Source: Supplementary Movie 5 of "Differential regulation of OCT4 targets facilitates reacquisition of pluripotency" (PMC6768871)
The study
The authors let mouse secondary induced pluripotent stem cells differentiate for set times by withdrawing 2i/LIF (N2B27 medium), then reseed them as single cells in serum/LIF on mouse embryonic fibroblast feeders, with or without doxycycline. Doxycycline induces Oct4, Sox2, Klf4 and c-Myc (OSKM). They ask whether the cells return to pluripotency.

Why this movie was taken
It is one of a series varying differentiation time and doxycycline. Here cells were differentiated for 96 h, then reseeded with doxycycline (96h + dox). Red is constitutive nuclear RFP in the seeded cells. Green is the Nanog::GFP reporter in live frames and NANOG antibody staining in the last frame, labelled "96 hrs staining". One panel, apparently a stitched 5 × 5 mosaic (20× objective). Stated imaging times are 0, 12, 24, 36, 48, 72 and 96 h, then after staining; the first usable frame is printed 12 hrs. Intervals are uneven. No scale bar is visible.

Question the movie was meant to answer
How do the number and arrangement of the reseeded cells change over time, and is there any Nanog signal, when and where?

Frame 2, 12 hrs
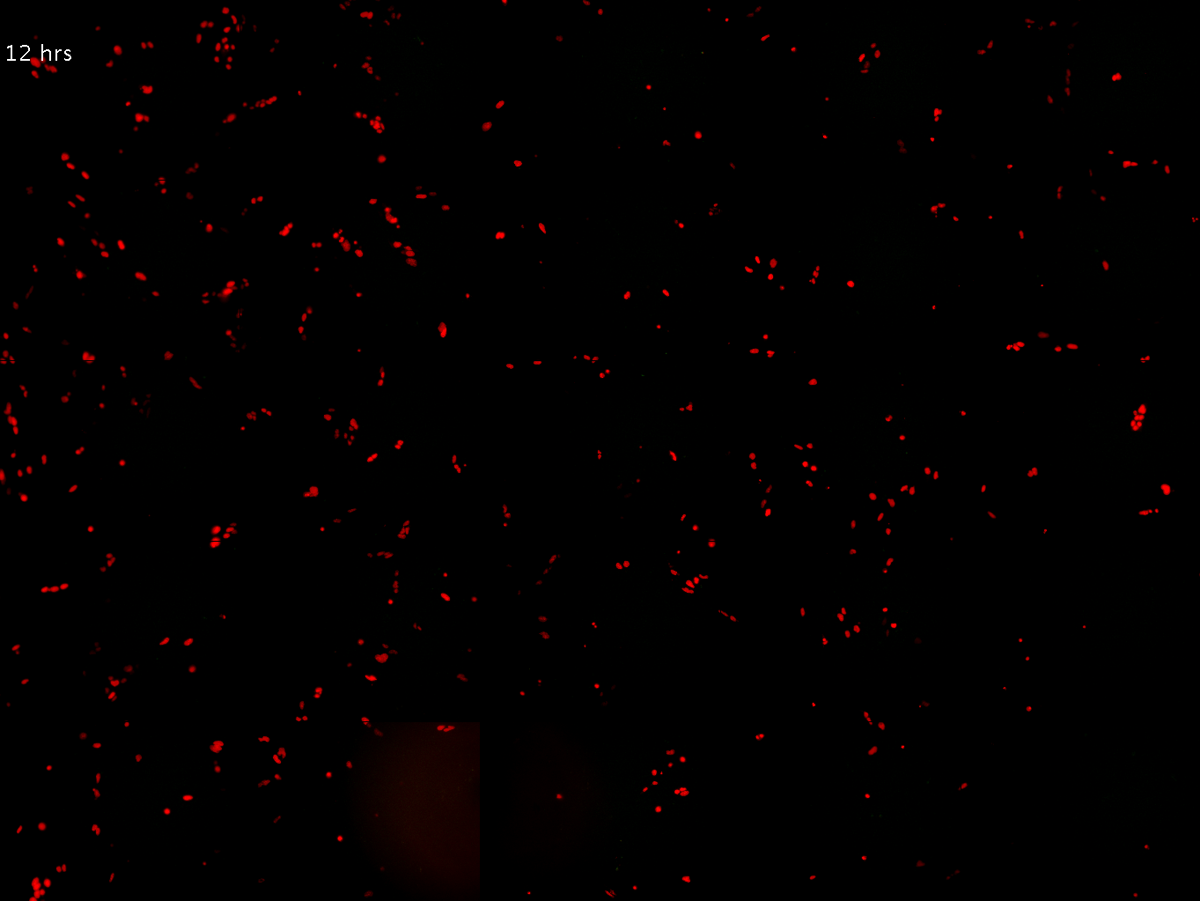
These are differentiated descendants of mouse iPSCs, reseeded on a feeder layer that carries no RFP and so stays unseen. In naive pluripotent cells, Oct4, Sox2, Nanog and their partners sustain one another's expression, supported by 2i/LIF. Withdrawing 2i/LIF lets that network collapse, and by 96 h most cells have probably left the naive state. Serum/LIF offers a permissive signal again through STAT3, while doxycycline forces OSKM expression from the transgenes. The test is whether this can restart the endogenous network, which Nanog::GFP would report, or whether the cells merely survive and proliferate.

At 12 h the cells have the dispersed arrangement expected soon after single-cell seeding: RFP nuclei lie singly, in pairs, and in loose groups or short rows, with only a few tight clumps and no large colonies. Pairs may be recent sisters or cells that settled together; one frame cannot tell. Many nuclei are oval or elongated, suggesting attached, spread cells, while the smallest bright dots could be condensed nuclei of dying cells. Density is uneven, higher on one side of the mosaic, probably from seeding. No Nanog::GFP is detectable, so the cells show no sign of having reactivated Nanog, although weak expression could fall below display threshold.

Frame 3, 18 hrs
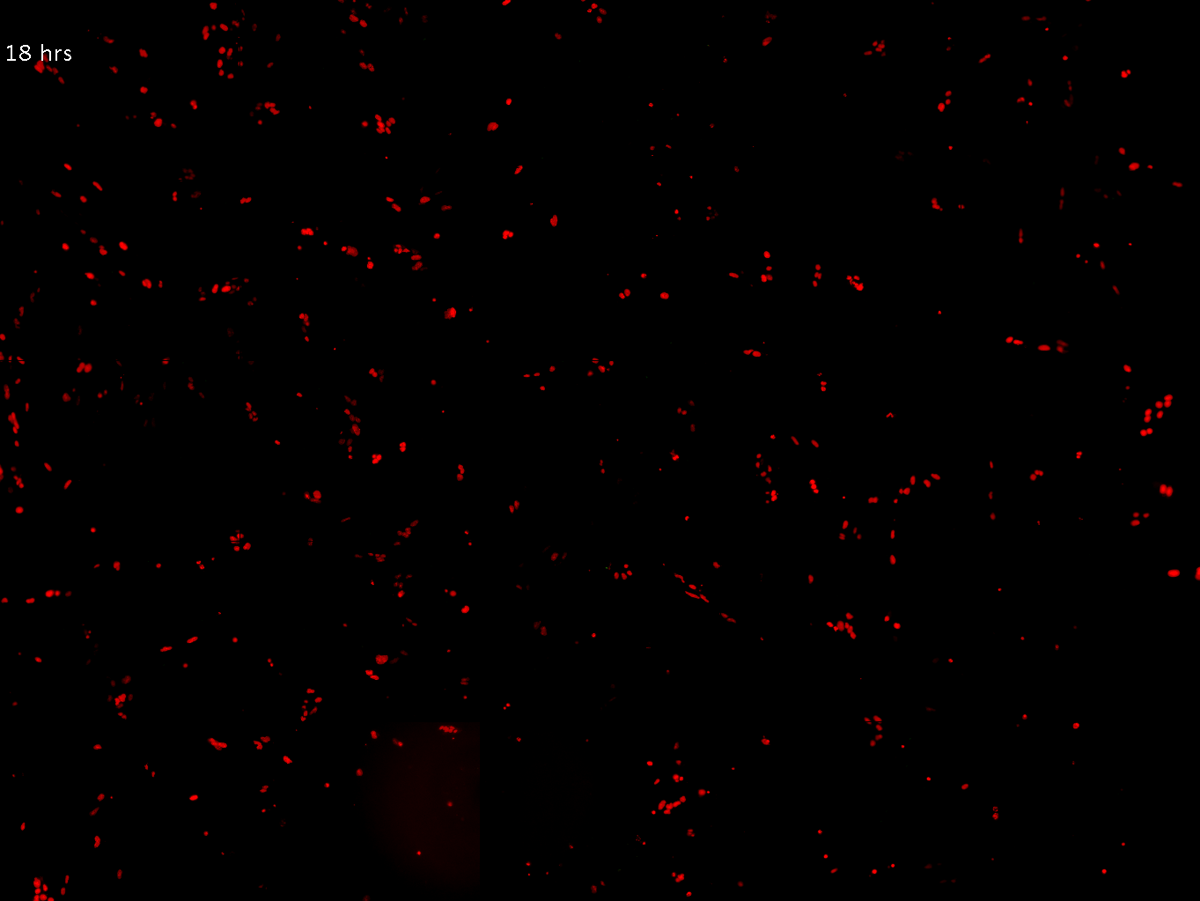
The reseeded cells are still rearranging, and some neighbourhoods are becoming small multicellular groups while the population begins a small rise: roughly 15% more RFP nuclei are distinguishable than at 12 h, in dense and sparse regions alike. A group near the top edge goes from five nuclei to about seven. Near one edge of the field, a tight clump has opened into a looser group with more distinguishable nuclei, which fits spreading, division or both. Elsewhere, a pair has become a cluster of about five nuclei, and several scattered nuclei now sit close together. Division probably supplies much of the overall gain, but six hours allows at most about one cycle for most cells, so migration and adhesion must also be at work where cells gather. Other positions have lost or dimmed nuclei, through movement, focus change or death, so local gains are partly offset.

Nanog::GFP remains undetectable, even in the tighter groups. Doxycycline should by now have induced OSKM protein in responsive cells, although this movie does not report it. Clustering is therefore not yet accompanied by visible Nanog reactivation, and compact grouping alone does not show pluripotency.

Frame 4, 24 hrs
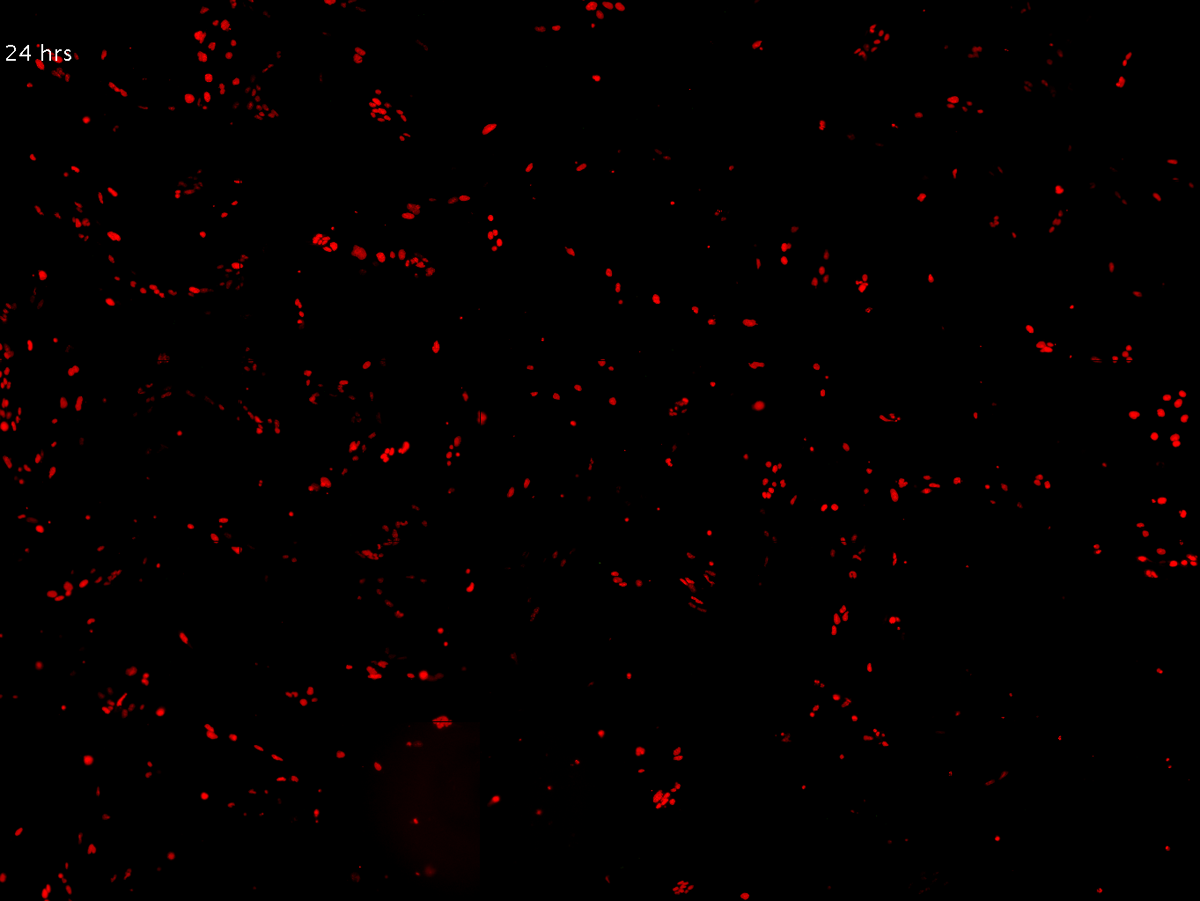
The reseeded population is expanding as well as rearranging: about a fifth more RFP nuclei are distinguishable than six hours earlier, and several small groups have enlarged. Division probably accounts for much of the overall gain, but not for every local one. One pair has become a compact cluster of about five or six nuclei, more than division could yield in six hours, so neighbours probably joined it or nuclei stacked on one another came apart. A nearby clump now holds around ten. Six-hour gaps prevent lineage tracing.

The cells are not all organising alike. Some stay tightly packed, as expected if cell–cell adhesion is strong, while others form strings, perhaps guided by the unseen feeders. At one edge of the field, a group of about eight or nine nuclei has spread apart with little gain in number, so these cells are moving or flattening rather than compacting.

Nanog::GFP is still undetectable in both compact and loose groups. Cells are thus surviving and probably proliferating under doxycycline without visible Nanog reactivation by 24 h.

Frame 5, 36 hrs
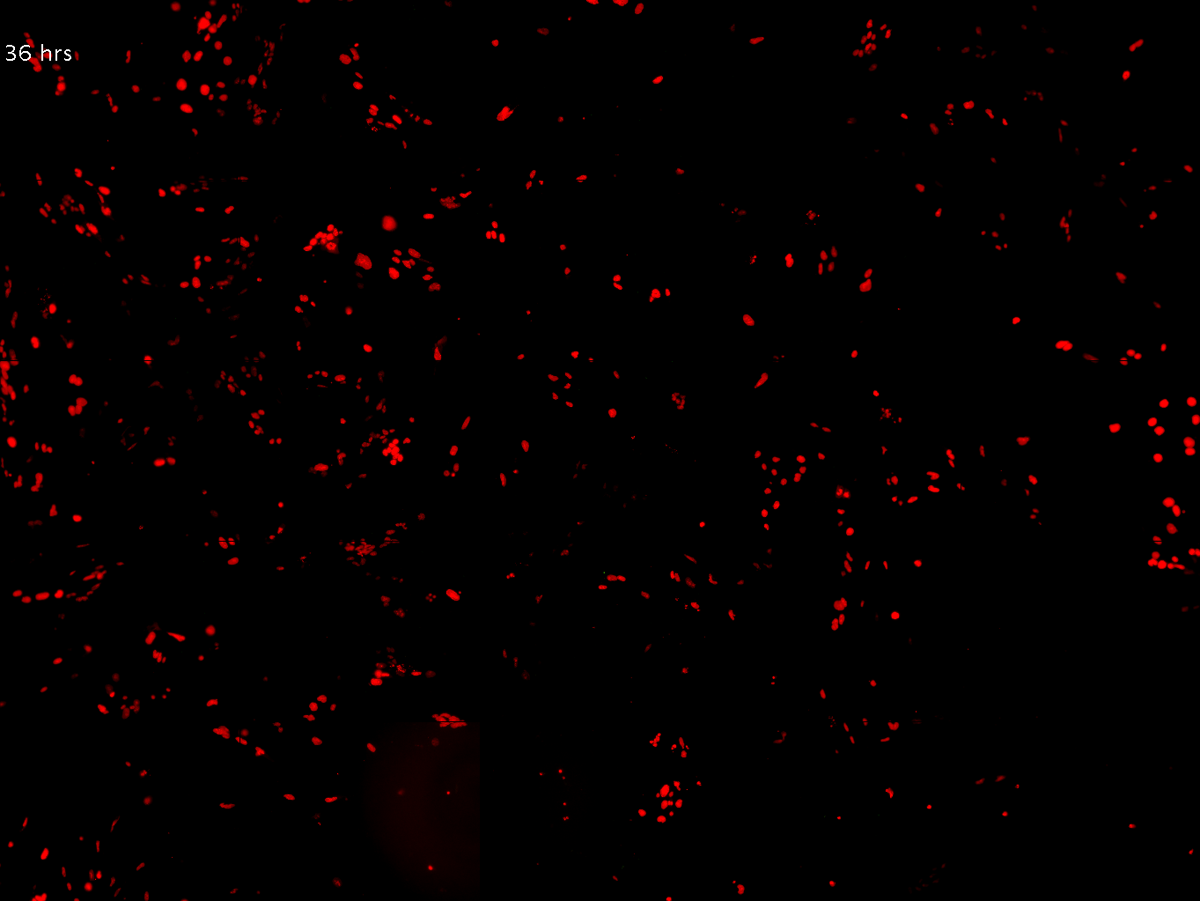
The reseeded cells are increasingly growing as local colonies, while others stay motile and dispersed. A short row of about four or five nuclei has become a tight cluster of around ten, and an already compact clump nearby has also gained nuclei. Twelve hours allows roughly one division for fast-cycling mouse cells, so proliferation probably explains most of this, with neighbours joining by migration. Daughters that stay packed probably retain strong cell–cell adhesion, which OSKM can promote in other reprogramming systems by restoring E-cadherin; adhesion is not measured here.

Other groups gain space rather than compactness: one clump has loosened into about ten separate nuclei, and an arc-like string has broken up, so such strings are transient arrangements. Sparse regions have gained little, and some isolated nuclei are gone from their earlier positions, through movement, focus change or death. Expansion is therefore uneven between founders.

Nanog::GFP remains undetectable, even in the tightest clusters, so colony growth still precedes any visible Nanog reactivation.

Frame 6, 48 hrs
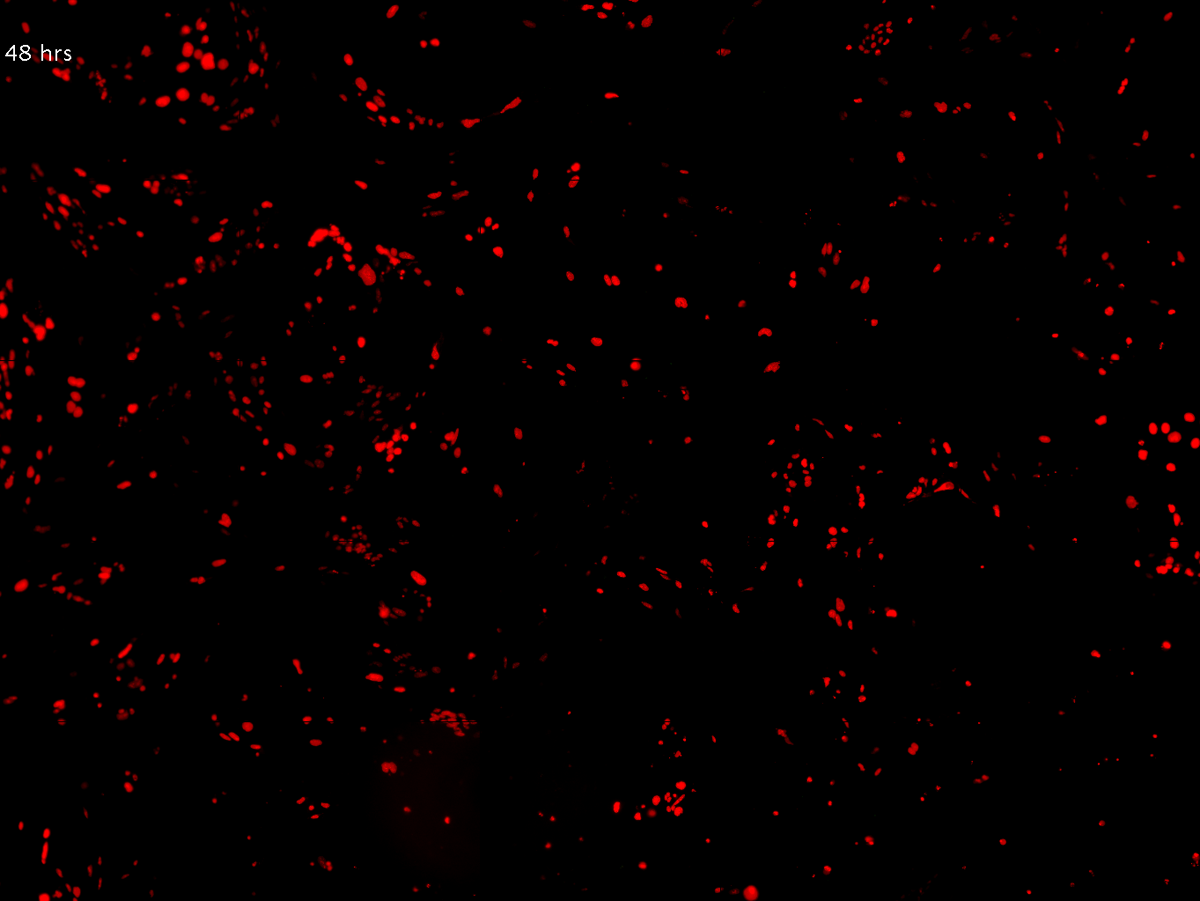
The reseeded population is still growing, with roughly an eighth more RFP nuclei than at 36 h, and it is separating into cells that multiply as colonies and cells that spread without multiplying much. Near the top edge, a loose group of twelve or thirteen nuclei has become a rounded patch of nearly twenty small, close-set nuclei, a gain of about half in 12 h and so less than one doubling. Left of centre, another packed group of small nuclei has broadened and gained members, so its cells are probably dividing and spreading together.

By contrast, one bright, tight clump has opened into a curved chain, so compactness at 36 h did not commit those cells to stay together. A nearby set of about five large nuclei barely changes, and one very large nucleus persists, perhaps in slow-cycling, arrested or polyploid cells. The colony-forming nuclei tend to be smaller and dimmer; fast cycling and crowding may contribute, but so may focus or RFP expression.

Nanog::GFP is still undetectable, even in the growing patches: after two days on doxycycline, proliferation has outpaced any visible return of Nanog.

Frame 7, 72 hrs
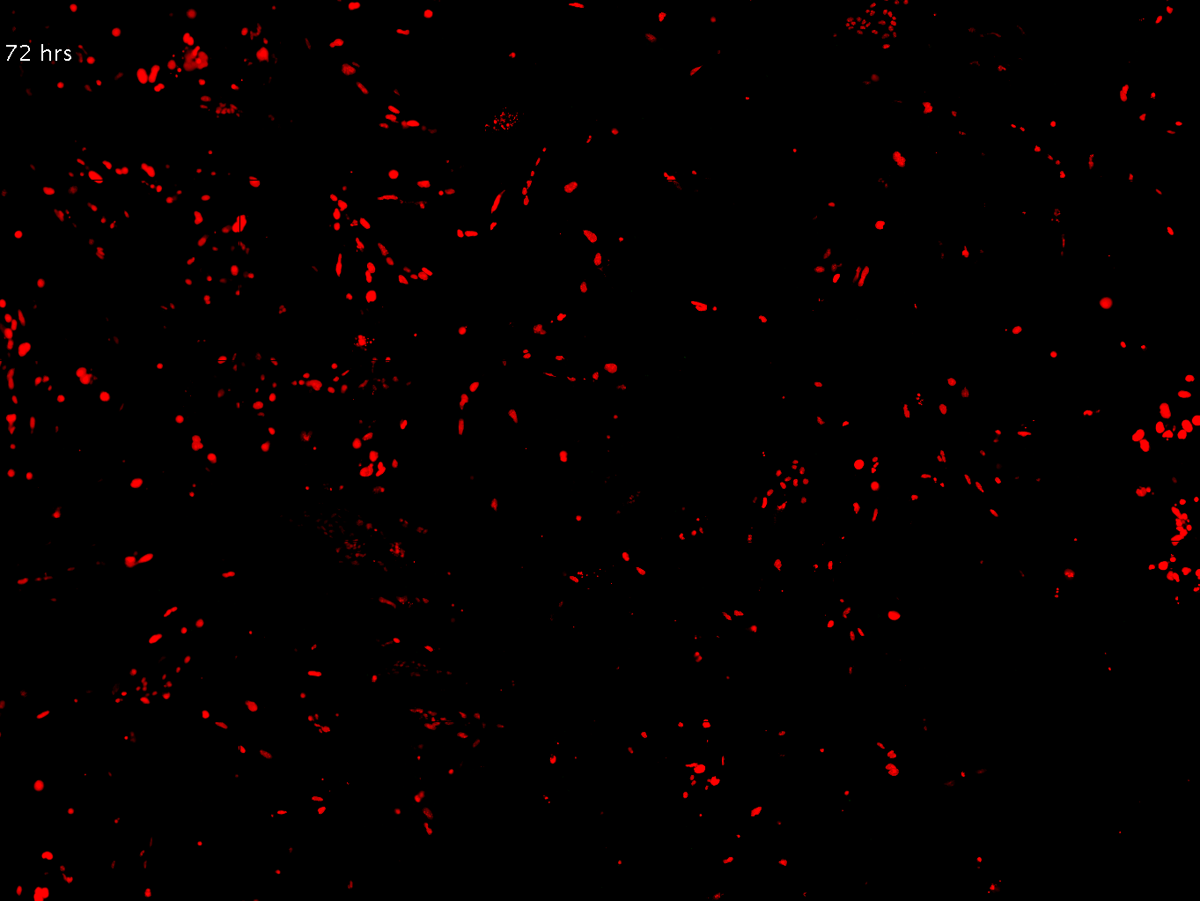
The reseeded population is now losing RFP nuclei faster than it gains them: about 15% fewer are distinguishable than at 48 h, with falls in dense and sparse regions alike, although a few colonies still grow. A fast-cycling culture could divide about twice in 24 h, so death or detachment probably removes many cells; defocus and loss of RFP can also hide some. One likely death is recognisable. Where two bright, drawn-out RFP bodies joined by a thin strand ended the upper arc of cells at 48 h, there is now a speckled cluster of twenty or more bodies of very unequal size, most far smaller than a nucleus. Fragmentation of the bright cells' nuclei explains this better than gathering of new cells, though no death marker is shown. In fibroblast reprogramming, c-Myc can drive apoptosis (PMC7316975), which is one possible cause here.

The top-edge colony has grown from nearly twenty to about twenty-seven close-set nuclei and now reaches the field edge. The packed group left of centre has spread into a wider, dimmer patch beside a tight new knot. Elsewhere, the bright curved chain has scattered into elongated, separate nuclei, and the very large nucleus beside it is no longer identifiable.

Nanog::GFP remains undetectable in compact and dispersed cells alike, so three days of doxycycline have supported selective colony growth without visible Nanog reactivation.

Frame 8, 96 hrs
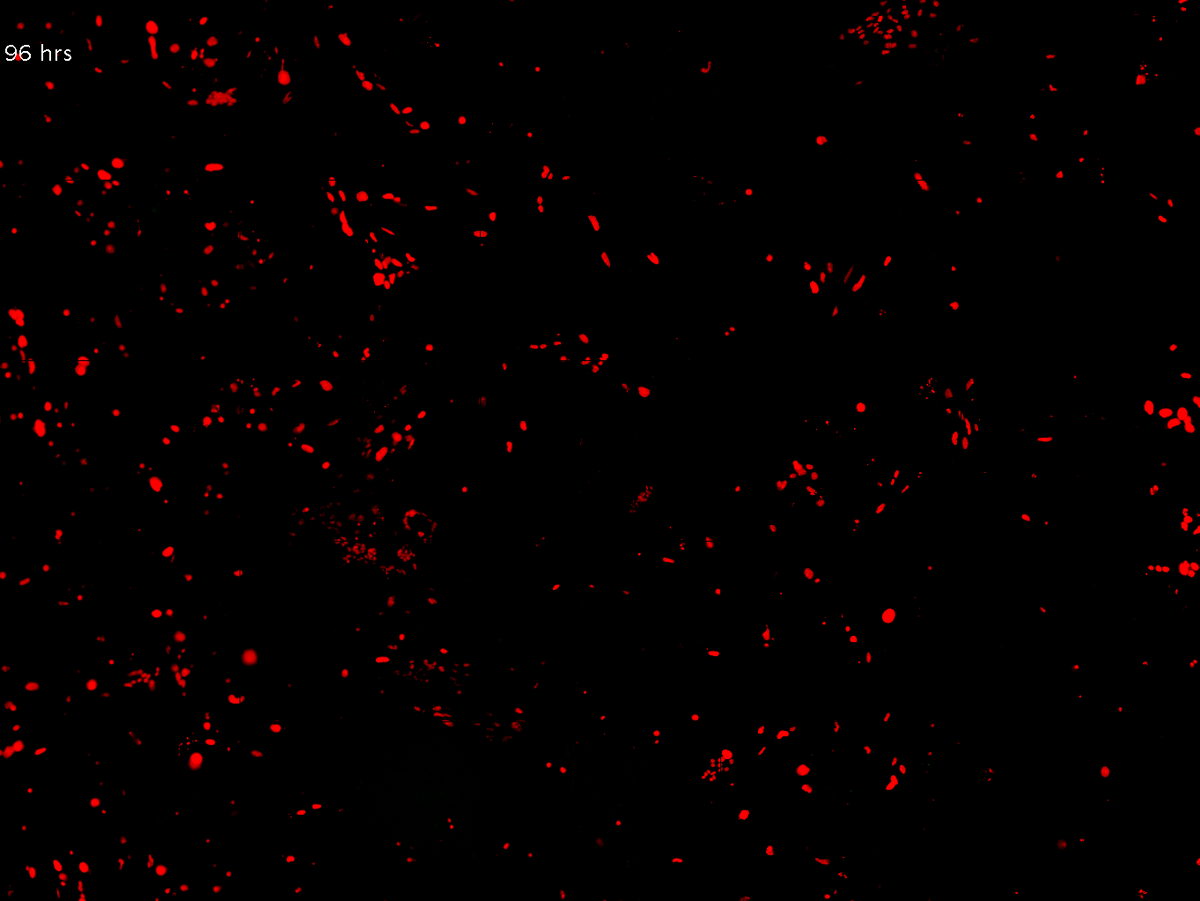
The reseeded population is in a balance of growth and loss, with no change in total RFP nuclei over this day. The top-edge colony grows from about twenty-seven to the high thirties of close-set nuclei, partly beyond the field. The colony left of centre, which descends from a group already packed at 36–48 h, has become denser, with some bodies in knots and others in a ring. Division probably contributes, and better focus or brighter RFP may reveal cells already there. Many of its RFP bodies are much smaller than top-edge nuclei, so some could be fragmenting nuclei rather than crowded living cells. The ring could be epithelial cells around a cavity, a colony border or chance spacing.

Other cells leave or are lost: the speckled cluster in the upper field is gone but for a few specks, consistent with clearance or detachment of a dead cell, and the tight clump at the right edge has thinned. Many isolated round nuclei, some large and blurred, may belong to rounded, loosely held cells. Some chain-forming cells have regrouped into a bright, compact cluster. One isolated nucleus has stayed in place and enlarged by about 70% in area, perhaps by arrest or polyploidy; OSKM triggers senescence in human fibroblasts (PMC5733499).

Nanog::GFP is still undetectable, even in the dense colonies, so four days of doxycycline have not visibly restored Nanog. Antibody staining can test whether the reporter missed weak NANOG.

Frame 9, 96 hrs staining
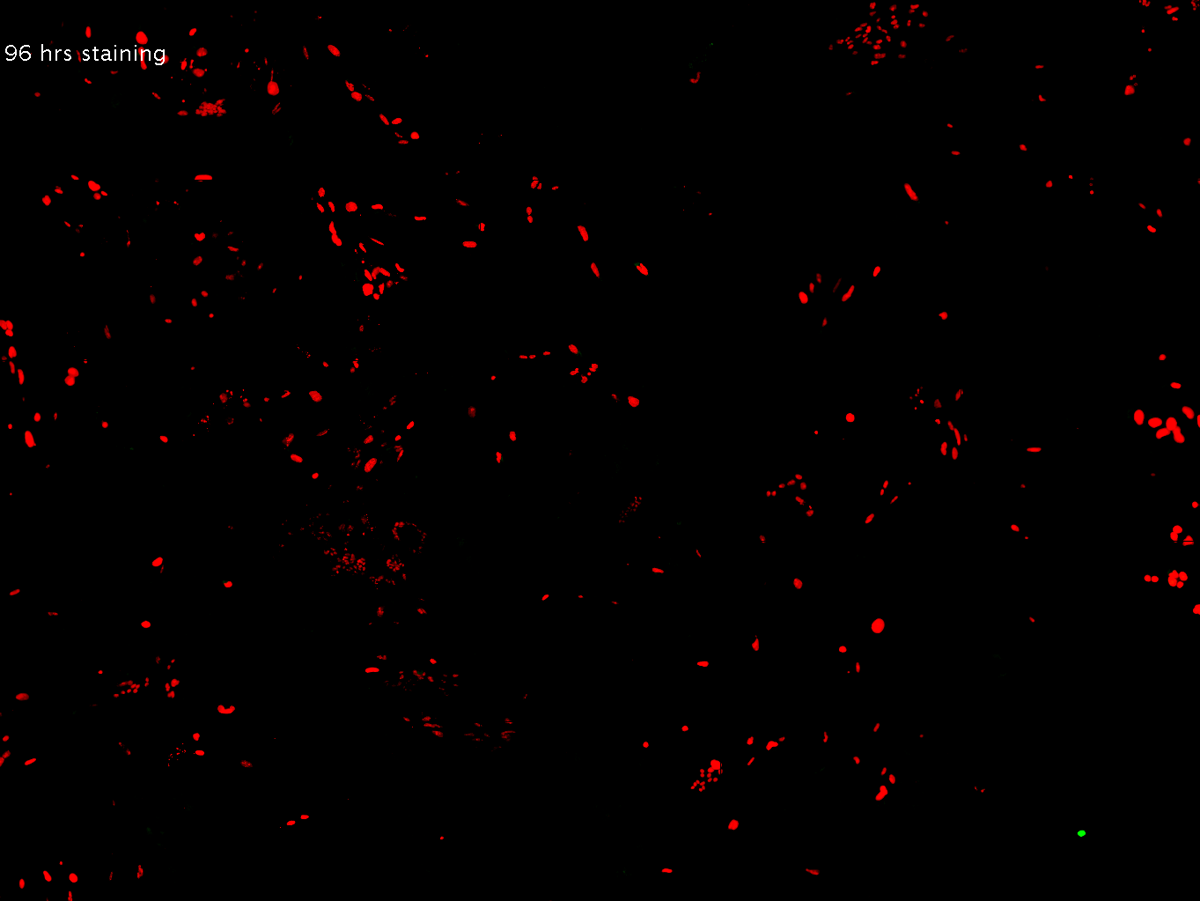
The cells are now fixed, so differences from the live 96 h frame reflect processing, not growth or migration. The colonies and many elongated or spread nuclei keep their arrangement: the top-edge colony, the knots and ring left of centre, and the chains are all still recognisable. Many isolated round nuclei, some large and blurred, are missing, especially on the left and lower side. These cells were probably dead or weakly attached and washed away, though RFP loss or a focus change could hide some. The live counts therefore probably overstated the firmly attached population.

NANOG staining is absent from the colonies at this display threshold, which supports the reporter's negative result. The only bright signal is one isolated spot at lower right, with no visible RFP and no matching nucleus in the live frame. It is probably antibody aggregate or debris, although an unlabelled NANOG-positive cell cannot be excluded. Without a visible positive control, weak NANOG remains possible, but these cells proliferated under doxycycline without detectable return to a NANOG-positive state.

